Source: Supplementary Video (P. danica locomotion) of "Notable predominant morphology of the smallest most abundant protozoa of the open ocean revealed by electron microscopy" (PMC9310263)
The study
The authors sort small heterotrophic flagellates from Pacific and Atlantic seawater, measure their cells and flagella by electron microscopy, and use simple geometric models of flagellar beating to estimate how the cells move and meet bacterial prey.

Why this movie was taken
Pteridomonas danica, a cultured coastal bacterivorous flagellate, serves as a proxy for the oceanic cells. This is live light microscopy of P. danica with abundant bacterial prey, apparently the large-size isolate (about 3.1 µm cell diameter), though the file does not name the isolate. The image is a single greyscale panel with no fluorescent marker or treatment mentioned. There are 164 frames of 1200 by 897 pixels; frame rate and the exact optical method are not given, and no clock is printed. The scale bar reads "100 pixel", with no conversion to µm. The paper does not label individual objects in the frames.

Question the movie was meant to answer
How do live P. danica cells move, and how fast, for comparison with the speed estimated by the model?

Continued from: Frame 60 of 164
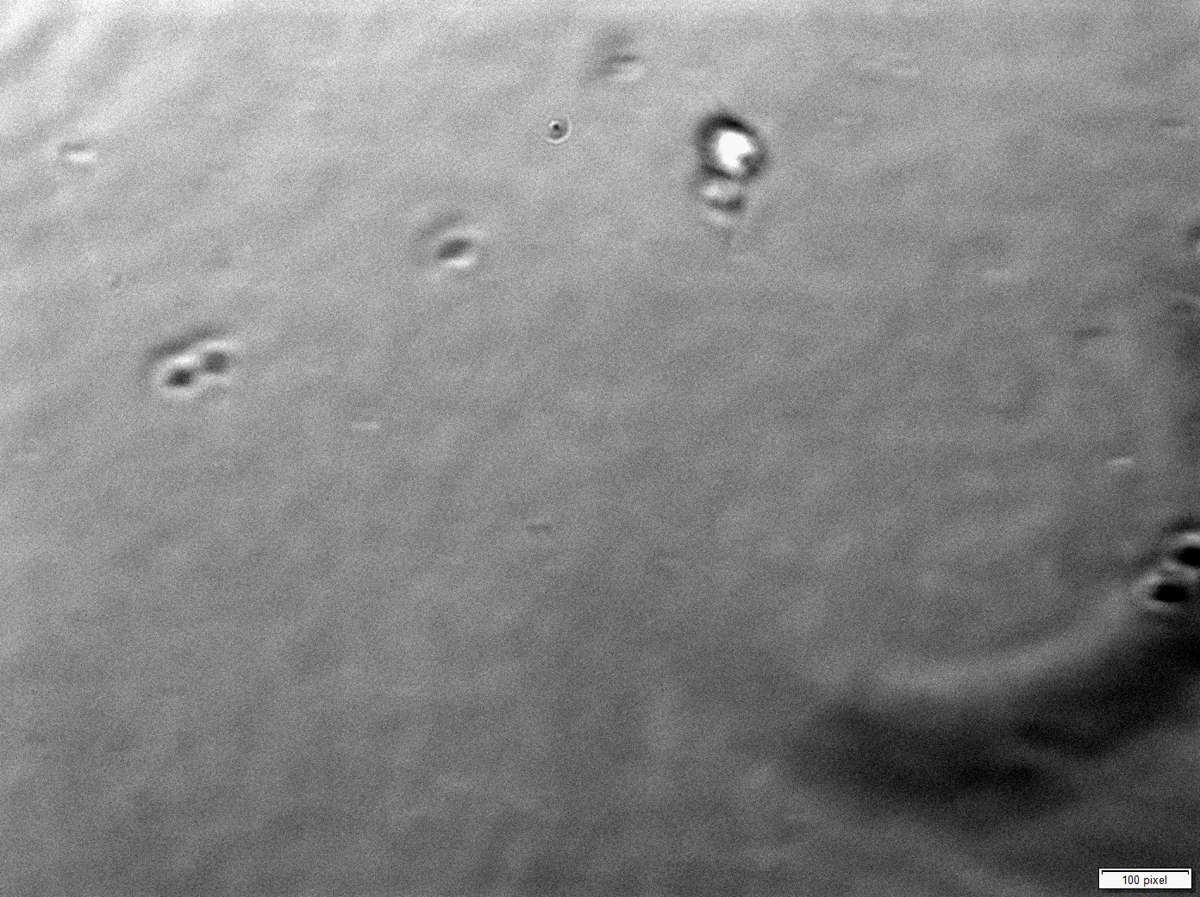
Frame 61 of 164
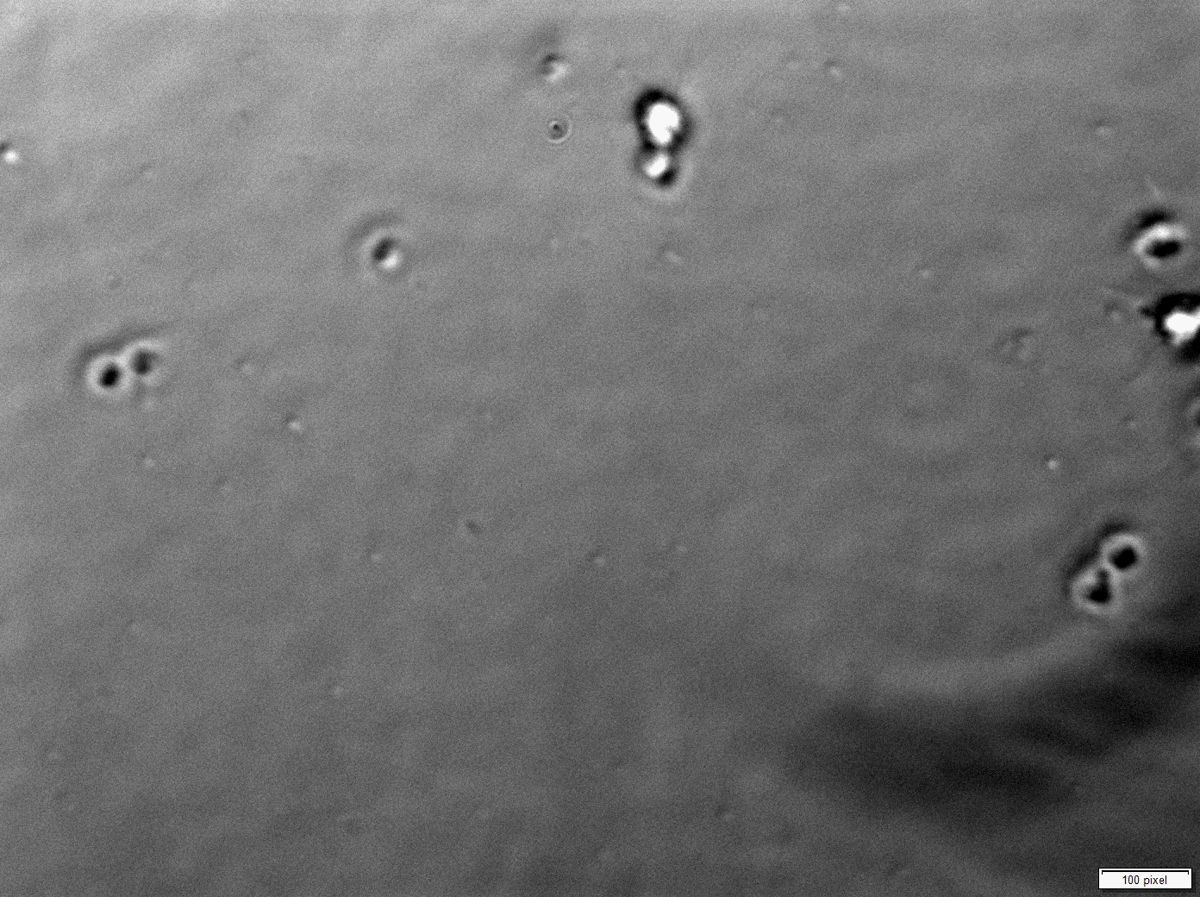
The *P. danica* cell keeps swimming through the stage move. Measured against its stationary neighbours, it advances a little over half an apparent diameter in this single frame, close to its established pace, so its flagellum is probably still beating. The cell-companion axis rotates only about 5 to 10 degrees in the same sense, compatible with the continuing turn. Travel now lies within a few degrees of that axis, so this step does not repeat the clear offset toward the inside of the turn. Blur in the previous frame makes that difference too uncertain to signal a change in thrust direction.

The companion stays attached. The faint thread behind it does not reappear in this sharper view, weakening my suggestion of a visible stalk.

The stage move brings in two strongly refractile bodies with fine projections. They may be more flagellates, even *P. danica*, but one view cannot distinguish flagella, tentacles and debris, or show whether either swims. No capture is visible.

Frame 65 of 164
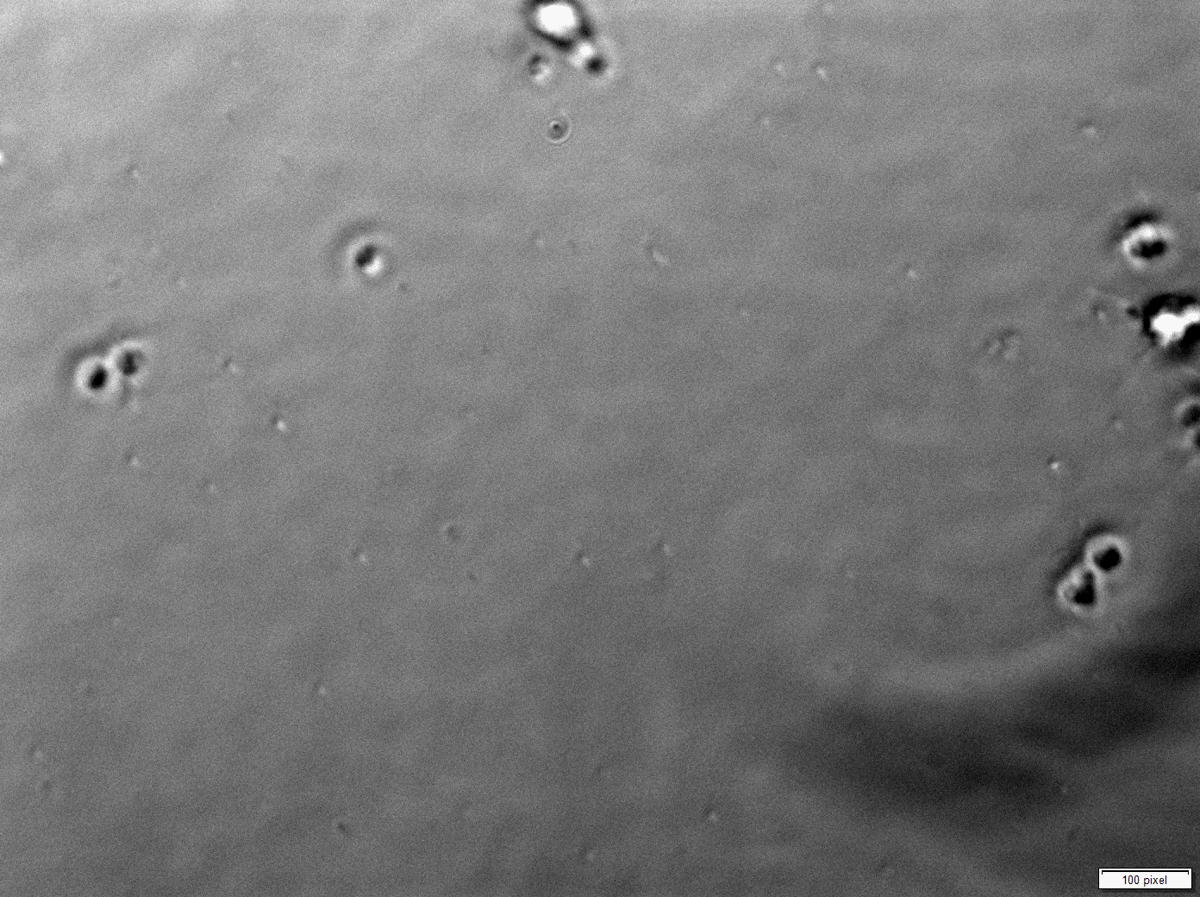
The *P. danica* cell keeps swimming and turning in the same sense, so its flagellum is probably still generating continuous thrust and torque. Measured against its stationary neighbours, it advances about two and a half to three apparent diameters in four frames, its established average pace. The cell-companion axis swings roughly 45 degrees, but unevenly, with about half of that in the first step.

Travel first lies close to the axis, then more than 20 degrees toward the inside of the turn over the last two frames. The offset therefore comes and goes, perhaps because the cell wobbles about its path or the companion swings on its attachment; the unresolved beat cannot distinguish these. The companion remains attached, brushing close past a particle that stays put. No capture is visible.

The two refractile bodies with projections shift only with the stationary neighbours, so neither is swimming. They could be anchored flagellates, where thrust would drive feeding currents, but no beating is resolved and debris remains possible.

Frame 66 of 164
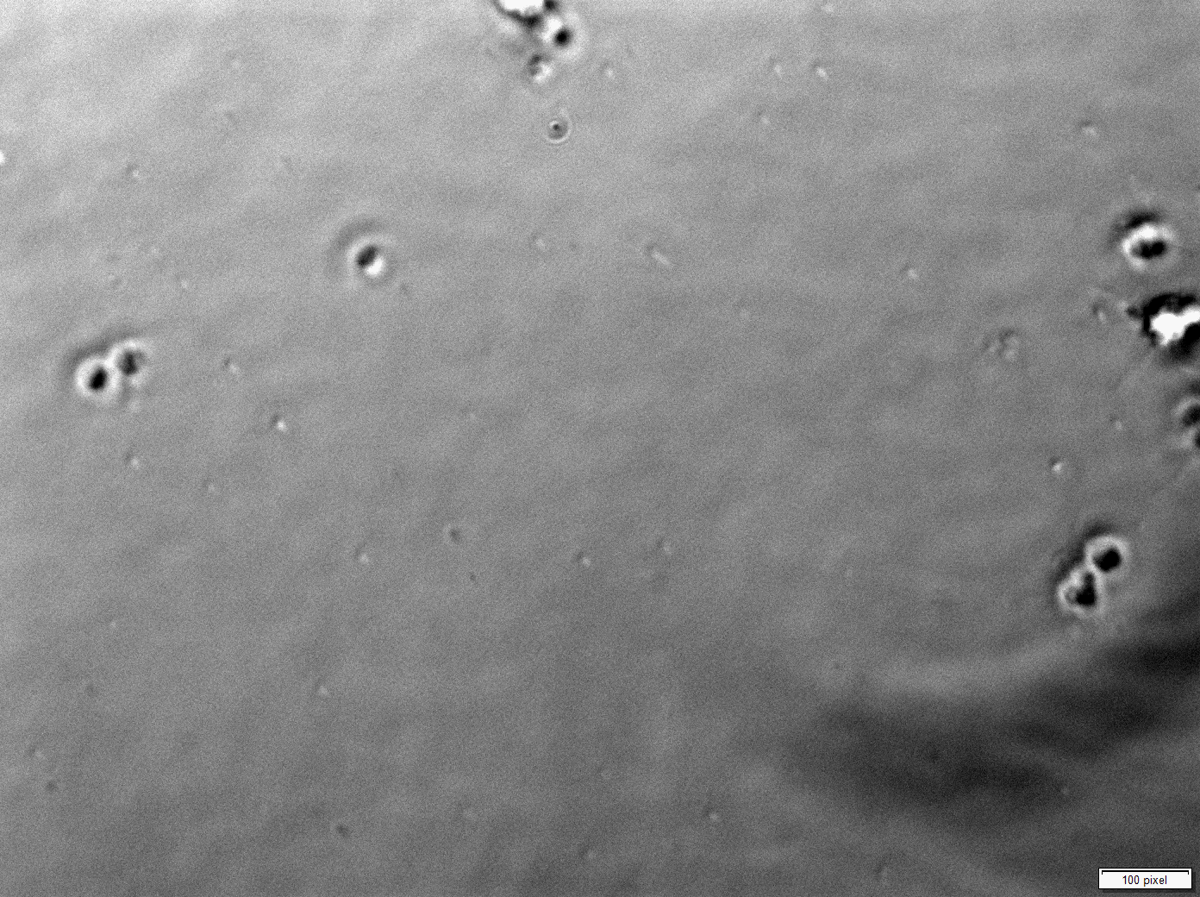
The *P. danica* cell keeps swimming flagellum-first, and this step gives a cleaner check on its pace because the larger stationary neighbours hold position, so the stage is essentially still. The cell body is now clipped by the field edge, so I follow its trailing companion, which advances about two-thirds of an apparent cell diameter. That matches the established pace without any stage correction, and implies that flagellar thrust probably continues. Cell and companion seem to rotate a little further in the same sense, but the clipping prevents a useful angle.

A speck now lies just behind the companion, probably a particle it had covered rather than something shed. The particle beside the path stays put, so no capture is visible.

The refractile bodies on the opposite side stay in place. Faint lines near them look different from the previous frame; these could be moving flagella or threads, but such weak contrast does not establish beating.

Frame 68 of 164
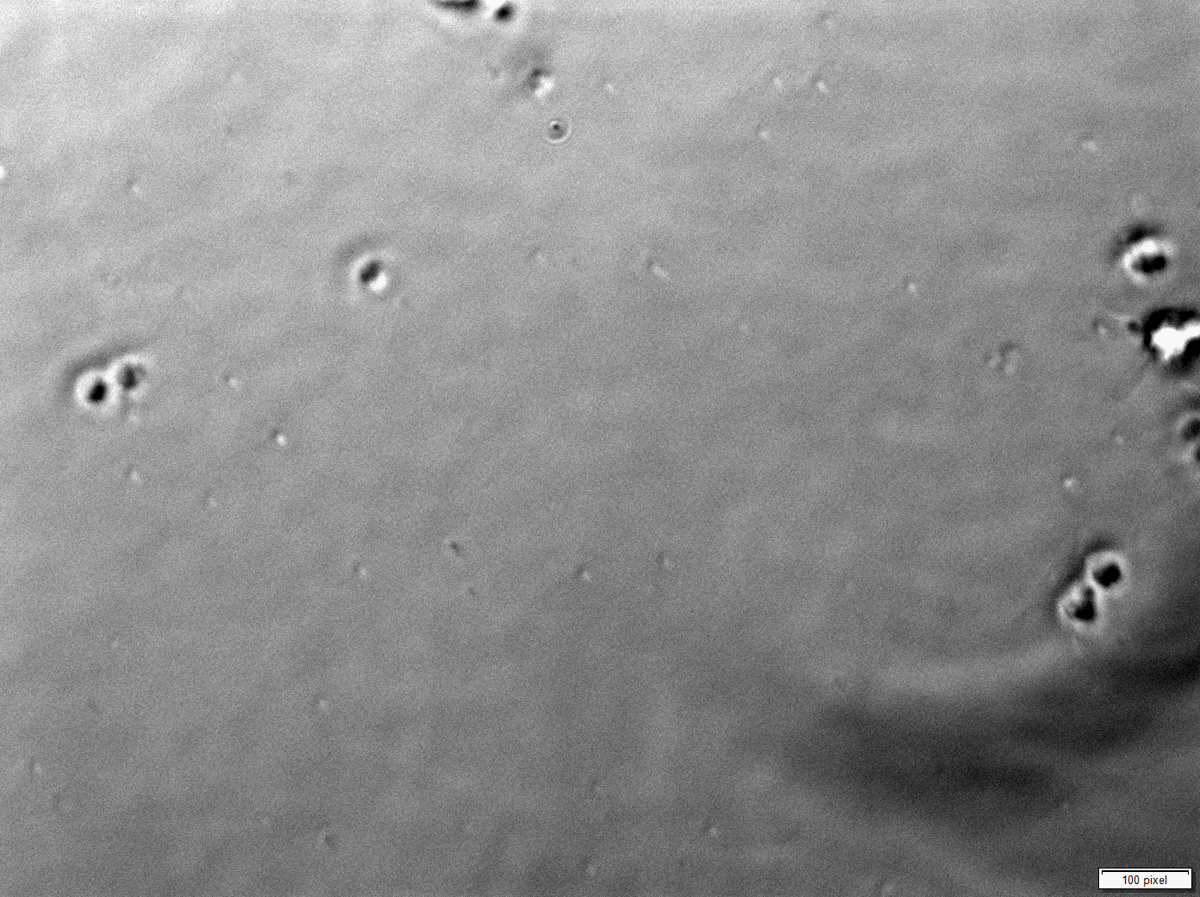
The *P. danica* cell keeps swimming out past the field edge. Measured by its trailing companion against the stationary neighbours, it gains about two-thirds of an apparent diameter in each of two steps, its established pace, so flagellar thrust probably continues. The pair lies more nearly along the edge than before, but clipping of the cell makes any turning angle unreliable. The particle it brushed past stays with its neighbours and was not captured.

Some bacteria-sized specks move independently. One between the paired bodies and the bright projecting body shifts roughly its own width toward the field edge, continuing a one-way drift begun several frames earlier, while another far away moves the opposite way. A bulk current is therefore unlikely. Such persistence also fits Brownian motion poorly; slow bacterial swimming or a local current near the non-swimming bodies is likelier, and one speck cannot separate them.

The refractile bodies still do not swim. One oblique thread beside the bright body persists, and a short one looks clearer, but neither shows a beat.

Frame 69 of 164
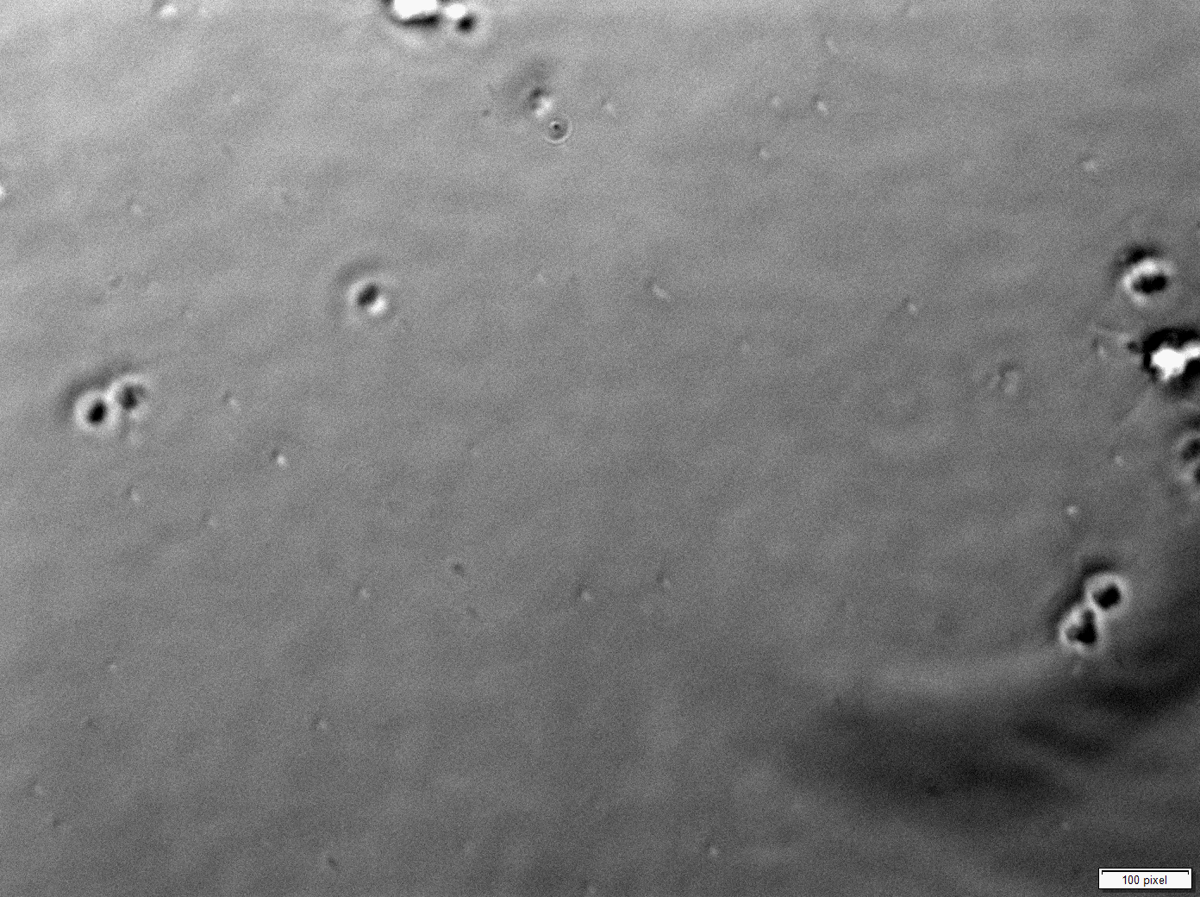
The *P. danica* cell keeps swimming at its established pace and is now travelling along the field edge. The stationary neighbours slide together as the stage moves; measured against them, the trailing companion advances about two-thirds of an apparent cell diameter. Thrust therefore probably continues. More of the cell is now visible ahead of the companion, and travel lies close to the line joining them, so this step shows little sideways offset. The cell is still clipped, so that angle is approximate. The companion remains attached.

The particle the cell brushed past moves only with its neighbours, so it was not captured. A small ringed spot nearby stays fixed while everything else shifts, so it is dirt in the optics, not prey.

Near the non-swimming bodies, the free speck again shifts less than its own width toward the pair. The step alone is small, but it extends the same one-way drift, which favours slow swimming or a weak local current over Brownian motion. The bright body's threads move with it, and no beat is resolved.

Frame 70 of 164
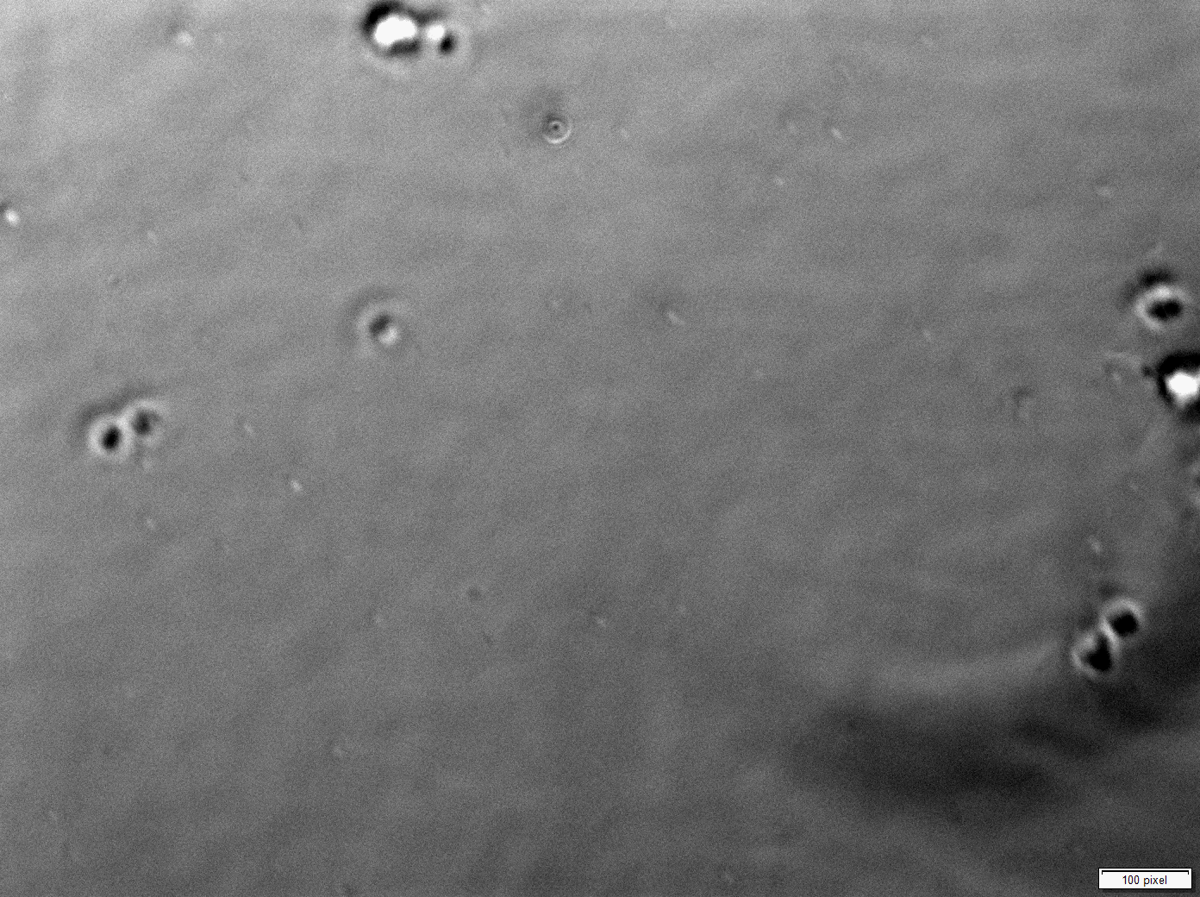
The *P. danica* cell keeps swimming at its established pace, so its flagellum is probably still pulling without a break. The stage move brings the whole cell back into view. Measured against neighbours that slide together, the cell-companion pair advances about two-thirds of an apparent cell diameter in this one frame. Travel lies within several degrees of the line joining them, as in the last step, so the sideways offset of the tight turn is small again. The companion still trails. No leading flagellum can be made out, but small specks are smeared along the stage movement, so a thin beating thread could easily be lost.

The particle the cell brushed past is not gone: its expected position now coincides with the dirt spot, which hides it.

The free speck near the non-swimming pair shifts nearer again, making about two-thirds of an apparent cell diameter since frame 62, always with a component toward the field edge. That is too persistent for simple Brownian motion. A weak feeding current or slow bacterial swimming would fit, though blur inflates the size of this last step.

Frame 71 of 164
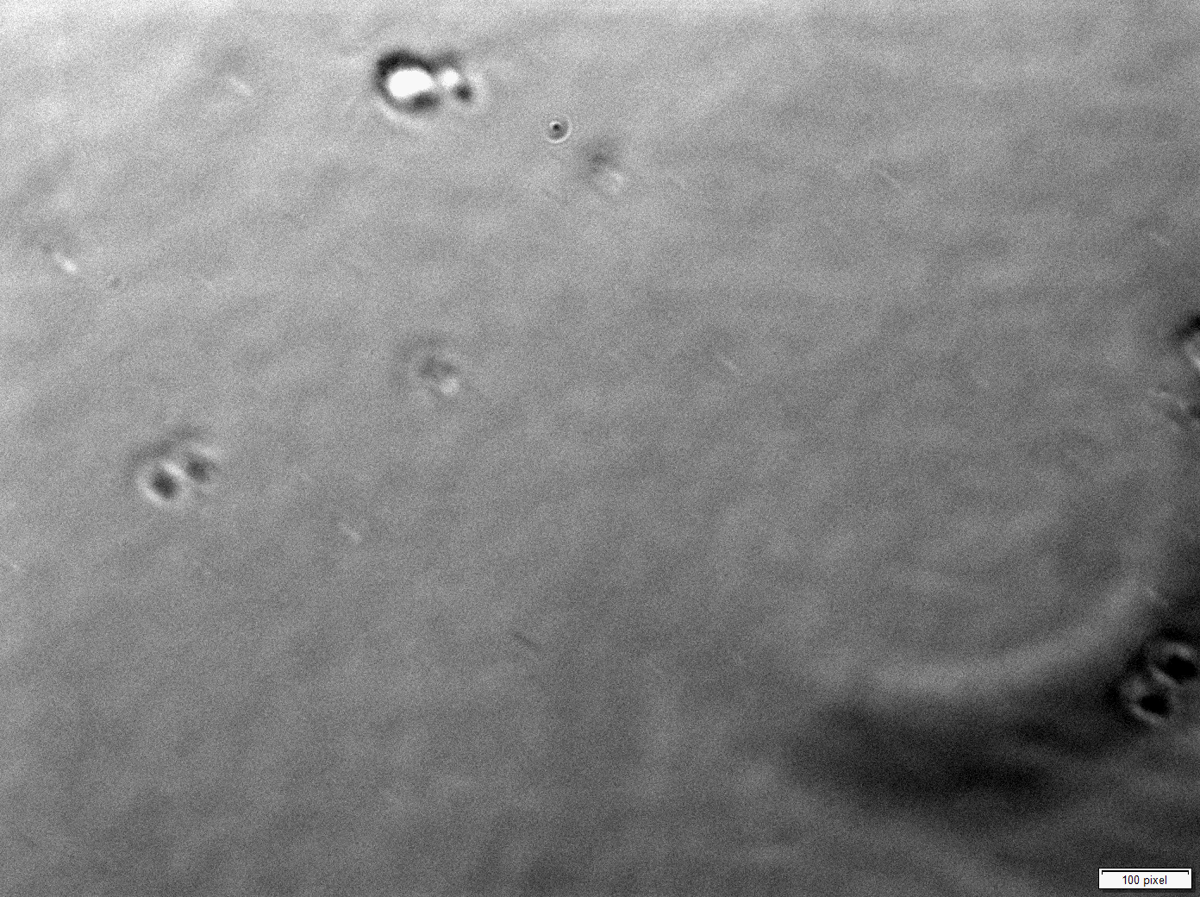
The *P. danica* cell holds its pace and its turning sense, so flagellar thrust and a modest steering torque probably both continue. The stationary neighbours slide together as the stage moves; measured against them, cell and companion advance about two-thirds of an apparent cell diameter. Their axis swings perhaps 5 to 10 degrees in the earlier sense, gentler than the average swing in the tight turn, and travel stays within several degrees of the axis. The companion still trails. Stage motion streaks the specks, so a thin leading flagellum could not be seen.

The particle hidden by the dirt spot now emerges where its neighbours predict, confirming that the cell passed it without capturing it.

The free speck near the non-swimming pair shows no clear further approach beyond the blur, so this frame neither strengthens nor refutes the feeding-current idea. Its one-way drift over the preceding frames still argues for directed motion, by flow or by swimming. The bright body with the oblique thread leaves the field with the stage shift, so it cannot be checked for a beat.

